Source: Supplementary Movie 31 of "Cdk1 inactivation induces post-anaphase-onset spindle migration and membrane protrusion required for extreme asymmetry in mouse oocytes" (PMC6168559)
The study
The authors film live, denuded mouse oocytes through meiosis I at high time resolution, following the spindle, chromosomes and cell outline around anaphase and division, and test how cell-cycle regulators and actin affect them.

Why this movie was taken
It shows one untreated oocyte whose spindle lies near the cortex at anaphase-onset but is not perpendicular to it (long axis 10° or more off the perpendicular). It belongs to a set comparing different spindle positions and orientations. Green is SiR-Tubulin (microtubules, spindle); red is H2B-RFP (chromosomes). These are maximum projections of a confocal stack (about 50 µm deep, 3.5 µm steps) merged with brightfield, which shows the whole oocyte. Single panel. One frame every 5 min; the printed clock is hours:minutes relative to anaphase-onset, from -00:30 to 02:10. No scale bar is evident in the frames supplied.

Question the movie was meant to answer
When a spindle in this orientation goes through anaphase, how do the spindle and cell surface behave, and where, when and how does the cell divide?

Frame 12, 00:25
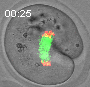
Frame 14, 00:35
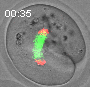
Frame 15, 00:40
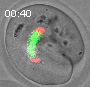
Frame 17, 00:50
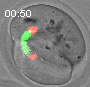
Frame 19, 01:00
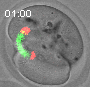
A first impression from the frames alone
A second furrow appears where the displaced midzone approaches, about 45-50 min after anaphase-onset. Seen: this cortex stays round until 00:40, flattens by 00:45 with a gap to the midzone, and is notched beside it by 00:50. The blurred edge from the first cleft reaches the same place. Inference 1: the central spindle still carries a furrow-inducing signal and the cortex stays competent this late, so moving the spindle acts as a natural spindle-relocation experiment. Inference 2: one furrow spread around the cell out of focus and surfaced here.

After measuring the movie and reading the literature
The far side of the oocyte furrows late
In one mouse egg (1 of 1 with this geometry that was available) whose off-centre spindle starts a furrow on the near side, the far side, described by the authors as not furrowing, stays round for about 40 minutes and then folds inward as the midzone of the spindle comes close; why it folds is untested.

What cannot be decided comes first. This is one oocyte, with no ring marker and no perturbation; none of the five other movies opened has its geometry. Why the far cortex folds is therefore untested. That it folds is seen.

The first reader saw the cortex opposite the first furrow flatten and then notch about 45-50 min after anaphase-onset. The outline trace gives a far-side depth of 0.3-0.8 px in frames 2-14, 3.7 px at 00:50 and 6.3 px at 01:05. The same measure finds the near furrow at 00:05 (4.5 px). The straight cortex at 00:45 is clearest by eye.

The event matters because the authors use this oocyte to state that the distal cortex does not furrow (n = 11; Fig. 8d and Movie 31 legend). For initiation during anaphase this fits. Later in this movie it does not: their 00:50 panel already contains the changed outline, unmarked. I cannot say whether the other ten oocytes do the same.

Two explanations remain close. In the first, one division plane closes unilaterally and the far cortex is its lagging edge. The cleft grows from the near side to the spindle, and a line appears by eye to reach the notch site. My ridge measurement is only weak support: it jumps, has competing ridges and overlaps the spindle. Leading and lagging edges are known in the C. elegans zygote.

In the second, the displaced midzone induces the far furrow locally. On checking, my early distances proved to be to the nearest cortex, not the notch site. Measured across from listed positions, the midzone lies about 43 px away at 00:15, 36 at 00:30 and 16-19 at 00:45. Central spindles furrowed both sides by 10-20 min in 2 of 2 movies, at gaps of roughly 31-39 µm. The far cortex here enters that range only at about 00:25-00:30, so the paper's distance rule could also explain a late furrow. I withdraw the claim that distance fails. Against local induction, a bent spindle reached the far cortex in Mos-depleted Movie 29 without a clear notch (1 oocyte, by eye).

The notch shallows to about 2 px by 01:50 as the chromosome groups meet in projection, so completed cleavage is not evident; a projection cannot settle it.

The nearest paper opened, on Nampt, describes unilateral furrowing near the midzone in depleted mouse oocytes. What is left as new is a late opposite fold in one untreated oocyte. I favour the lagging edge (55%) over local induction (35%). Three-dimensional RhoA or membrane imaging would decide.

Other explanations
1. Local induction by the displaced midzone in still-competent cortex (about 35%, raised after correcting the distances; untested). For: the distance across falls from about 43 px (00:15) to 16-19 px (00:45), and the notch forms beside the midzone. In Movies 32 and 26 both sides furrowed by 10-20 min at initial midzone-centre gaps of roughly 31-39 µm (assumed diameter, projected); here the gap falls to that range only at about 00:25-00:30, so a distance rule is compatible. My earlier claim that distance alone fits poorly is withdrawn. Against: cleft and midzone arrive together and are confounded; in Movie 29 a spindle reached the far cortex without a clear notch (1 oocyte), though it is Mos-depleted and later.
2. Passive pull by the bent spindle or cytoplasmic flow (about 8%). For: the notch shallows as microtubules disappear. Against: flattening starts with a clear gap.
3. Focus change or cell rolling (about 2%). For: edge blur and an outer bulge at 00:45-00:55. Against: a notch of 4-6 px lasts from 00:55 to 01:35.

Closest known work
Nearest: PMC7341875 (passages opened): mouse meiosis I, same assay; unilateral furrowing on the side closer to the midzone after Nampt or Mos depletion. Left as new: the delayed fold of the opposite side, in an untreated oocyte, not described in the passages read.
PMC6168559 (source, opened): same oocyte, near furrow, distance idea and tracking through the centre; late far notch not described.
PMC12013513 (passages opened): C. elegans zygote, leading edge ingresses before lagging edge of one ring; same pattern, other cell, with markers.
PMC5177604 (passages opened): local ECT2 recruitment gives unilateral furrows in human cells; optogenetic, not a moving spindle.
PMC3256179 (passages opened): symmetric mouse oocyte division from central chromosomes; not a one-sided start.
Rappaport-style spindle displacement is from memory only; a lead, not a test.

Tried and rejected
Rejected: tracing, drift or repeated-frame artefact; spindle contact as the trigger. Withdrawn on checking: (a) 34-36 px as the distance to the notch site, and with it the argument that distance alone fails and that the near furrow suppresses the far side; (b) 'a single, steadily moving front'; (c) 'the front is still on the near side of the midzone at 00:45' (the ridge, x 27, lies within the midzone, x 24-34). The a check distances before 00:05 are also not distances to the notch site and are not used. Tracer gaps in Movies 30 and 33 after protrusion are unreliable (trace crosses the spindle) and not used; those movies and Movie 29 were judged by eye. The trace kink at 00:40 was not counted as onset. Not run: re-measuring distance along a fixed axis, and repeating in a second oocyte (none available).

